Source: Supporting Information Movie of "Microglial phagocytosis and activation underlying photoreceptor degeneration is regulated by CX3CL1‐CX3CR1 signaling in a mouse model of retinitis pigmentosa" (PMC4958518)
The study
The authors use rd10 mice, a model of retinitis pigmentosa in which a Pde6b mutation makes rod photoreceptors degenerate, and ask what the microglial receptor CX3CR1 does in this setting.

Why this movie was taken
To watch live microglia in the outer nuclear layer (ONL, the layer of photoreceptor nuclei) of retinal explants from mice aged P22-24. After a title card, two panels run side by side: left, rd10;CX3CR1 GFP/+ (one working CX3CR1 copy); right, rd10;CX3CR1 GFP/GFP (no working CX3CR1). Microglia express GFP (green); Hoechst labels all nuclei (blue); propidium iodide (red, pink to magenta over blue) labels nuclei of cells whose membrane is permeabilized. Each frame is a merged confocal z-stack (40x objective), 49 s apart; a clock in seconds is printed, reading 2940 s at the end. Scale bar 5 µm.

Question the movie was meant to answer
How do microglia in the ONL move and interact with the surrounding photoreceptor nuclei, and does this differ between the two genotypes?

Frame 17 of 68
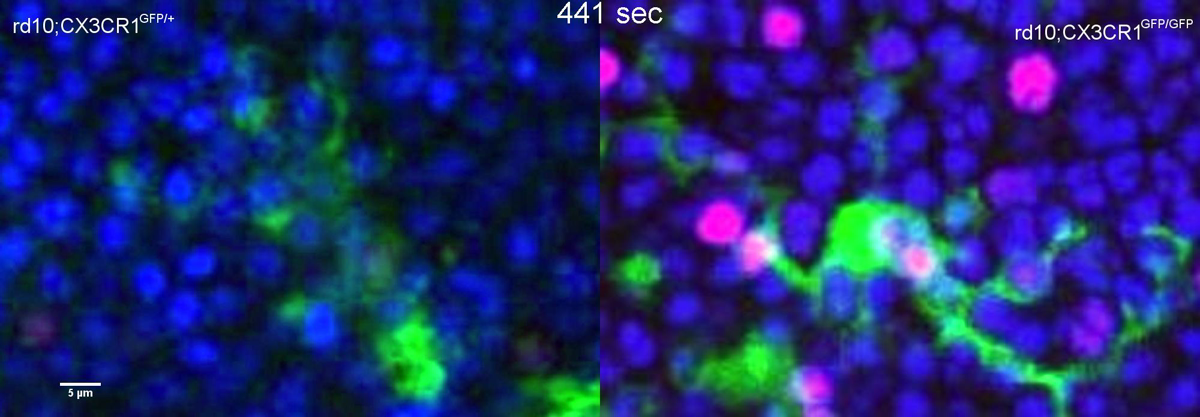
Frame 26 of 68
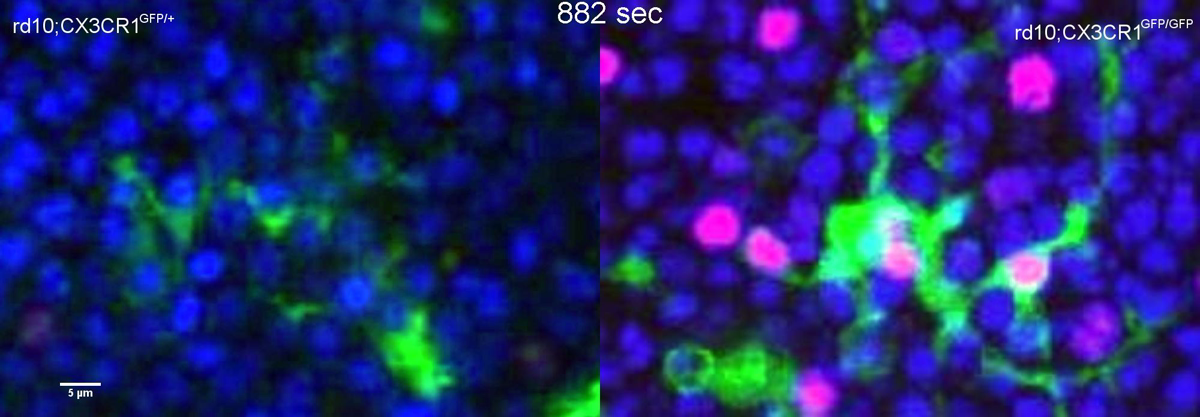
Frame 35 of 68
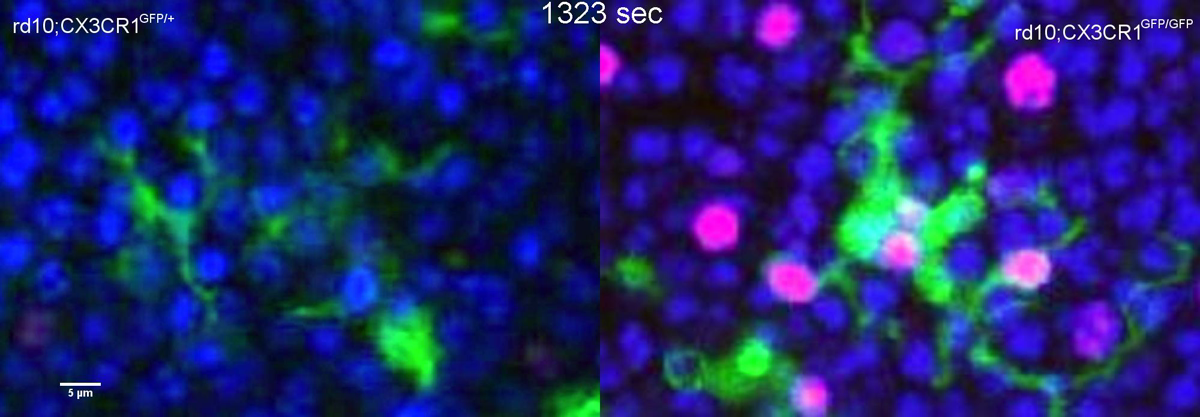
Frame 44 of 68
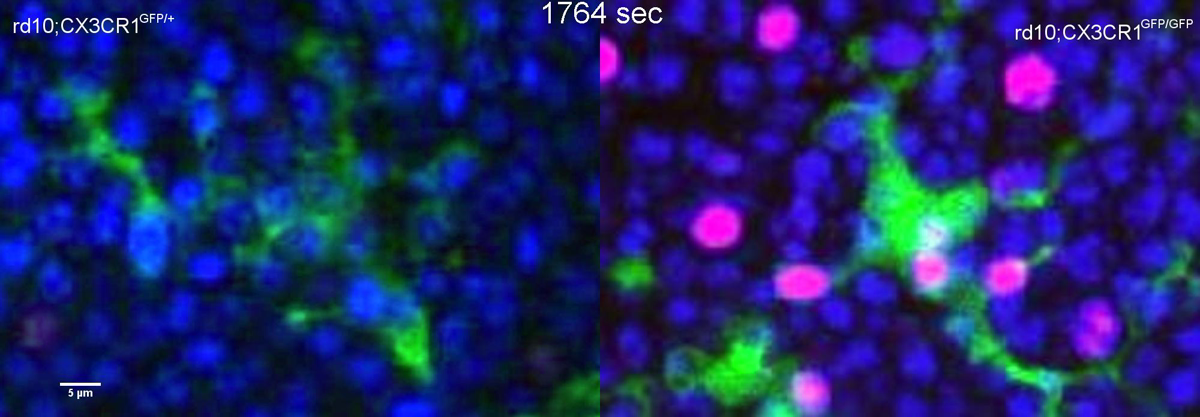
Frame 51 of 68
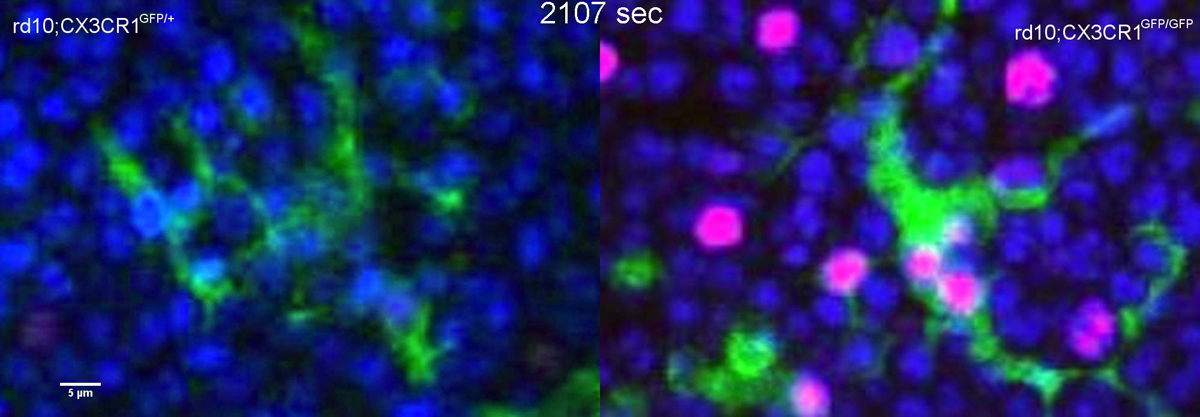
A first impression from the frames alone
One rod followed from GFP ring, through permeabilization, to delivery at the soma. Seen: a PI-negative nucleus is ringed at 245-294 s, gains a central PI spot at 441 s, is full by 588 s, gets a thick sleeve by 686 s, rests until about 1370 s, then moves to the soma by 2107 s. Known: engulfed rods turn PI-positive in earlier rd10 work. The roughly 13 min pause between full permeabilization and transport is not explained by the background. Inference: sealing the cup, loosening rod attachments, or waiting for another cargo to be processed could set the delay. Merged stacks do not prove enclosure.

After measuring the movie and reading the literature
A captured rod pauses before being hauled inward
In one movie of a degenerating mouse retina, an immune cell wraps a rod photoreceptor, the rod turns leaky within minutes, rests about 15 minutes and is then drawn to the cell body; the source paper already shows this sequence, and a second rod paused only half as long.

First, what could not be tested. Stacks are merged, there is one movie and one cell, and no sealing or membrane reporter, so enclosure and the cause of the pause are untested. A rule that branch withdrawal gates transport failed on the second rod, and my idea that dye enters an open cup failed a threshold check.

What is seen. Microglia in the rd10 retina wrap rods, and some wrapped rods become permeable. The reader's description of one rod holds up. A GFP ring comes and goes from 98 s and is complete around the PI-negative nucleus at 245-294 s. Propidium iodide appears in the nuclear centre at 441 s and fills the nucleus by 588 s. A thick sleeve is present from 686 s. The nucleus rests with 0.1 µm jitter, starts moving at 1470 s and has travelled 8.4 µm by 2107 s. Reference nuclei stay within 0.7 µm, so this is not drift.

Two of two rods paused, but not equally: about 880 s for this rod and 440 s for the second, which also stalled midway. So there is no fixed delay. Being ringed does not commit a rod: 4 of 6 other ringed positions stayed PI-negative, one after being ringed in 17 frames, as transient probing predicts.

In this rod the pause was not idle. The branch sent an arm past it, and that arm was gone by 1372 s at four thresholds, shortly before transport began. This is one of two rods; the arm also seems to return at about 1960-2009 s while the rod is still moving. That withdrawal causes transport is a guess. Sealing alone explains the delay poorly, since the sleeve looks complete for over 700 s before movement; queuing and loosening of attachments remain open.

The open-cup idea, against the paper's wording of PI entry within a phagosome, is now weak: ring coverage during filling is 0.5-0.8 at one threshold but 1.0 at lower ones. I put it at 0.15.

Source and literature. Fig 3D already presents this rod as probing, engulfment, permeabilization and translocation, and the text states the sequence but, in the passages read, not the pause. The other four figures show no live imaging. Delivery of phagosomes to the soma is known from rd10 explants and zebrafish. What is left as new is a measured, unequal pause in two rods of one cell. Overall: real, mostly published, of modest interest.

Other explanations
1. Slow sealing sets the delay (about 0.15). For: ring GFP strengthens until 686 s. Against: the ring then stays complete for nearly 700-800 s before movement. Sealing itself is untested in merged stacks.
2. Waiting for another cargo (about 0.15). For: A moves first (931 s) and B starts at 1470 s when A has slowed to about 0.2 µm/min; zebrafish microglia engulf one neuron at a time. Against: both move together at about 1860-2060 s. n = 1 pair.
3. Rod attachments must loosen (about 0.1). For: 2 of 2 rods pause. No rod-membrane label; untested.
4. Hidden z movement (about 0.1 for the pause, below 0.05 for the sequence). For: merged stacks. Against: 0.1 µm lateral jitter, then 8 µm of transport while the references stay put.
5. The rod was dying anyway and PI is unrelated to capture (about 0.2). For: isolated PI+ nuclei exist with no visible microglia, and 4 of 6 rechecked ringed positions stay PI-negative. Against: both rods seen to turn PI+ in place were in microglial contact, A from the contact side.
These are not exclusive.

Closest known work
PMC4958518 (opened): nearest; same rod and the same four steps. Left as new: only the measured pause, its inequality in two rods, and the arm in one rod. 
PMC4568951, Zhao 2015 (opened): rd10 CX3CR1 GFP/+ explants; contact, complete engulfment and translocation in about 10-15 min, while other somata are probed. Here about 31 min from complete ring (245 s) to soma (2107 s), one rod, CX3CR1-null. 
PMC9674339 (opened): zebrafish branch-mediated engulfment, phagosomes moved to the soma, one neuron at a time, centrosome rate-limiting; no PI. 
PMC4553390 (opened): zebrafish engulfment and transport away of debris; no pause measured in the passages read. 
PMC10820749 (search result only, not opened).

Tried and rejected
Fixed PI-to-transport delay: rejected, about 440 s (A) against 880 s (B). 
Arm withdrawal as a general gate: seen in 1 of 2 rods. 
Open cup during PI entry: not robust, coverage is 1.0 at thresholds 50-60. My earlier single-threshold figure of 0.5-0.8 should not be relied on. 
Ring predicts PI: rejected, 4 of 6 other ringed positions stay PI-negative, 2 of them ringed repeatedly. 
Thin rim as proof of enclosure: not accepted, false rim on static PI+ nuclei. 
Arm measure after about 1950 s: unreliable, other soma processes enter the sector. 
PI onset in a third nucleus at the soma: suggestive by eye at 441 s, unmeasurable under saturated GFP. 
Drift or splicing: rejected.

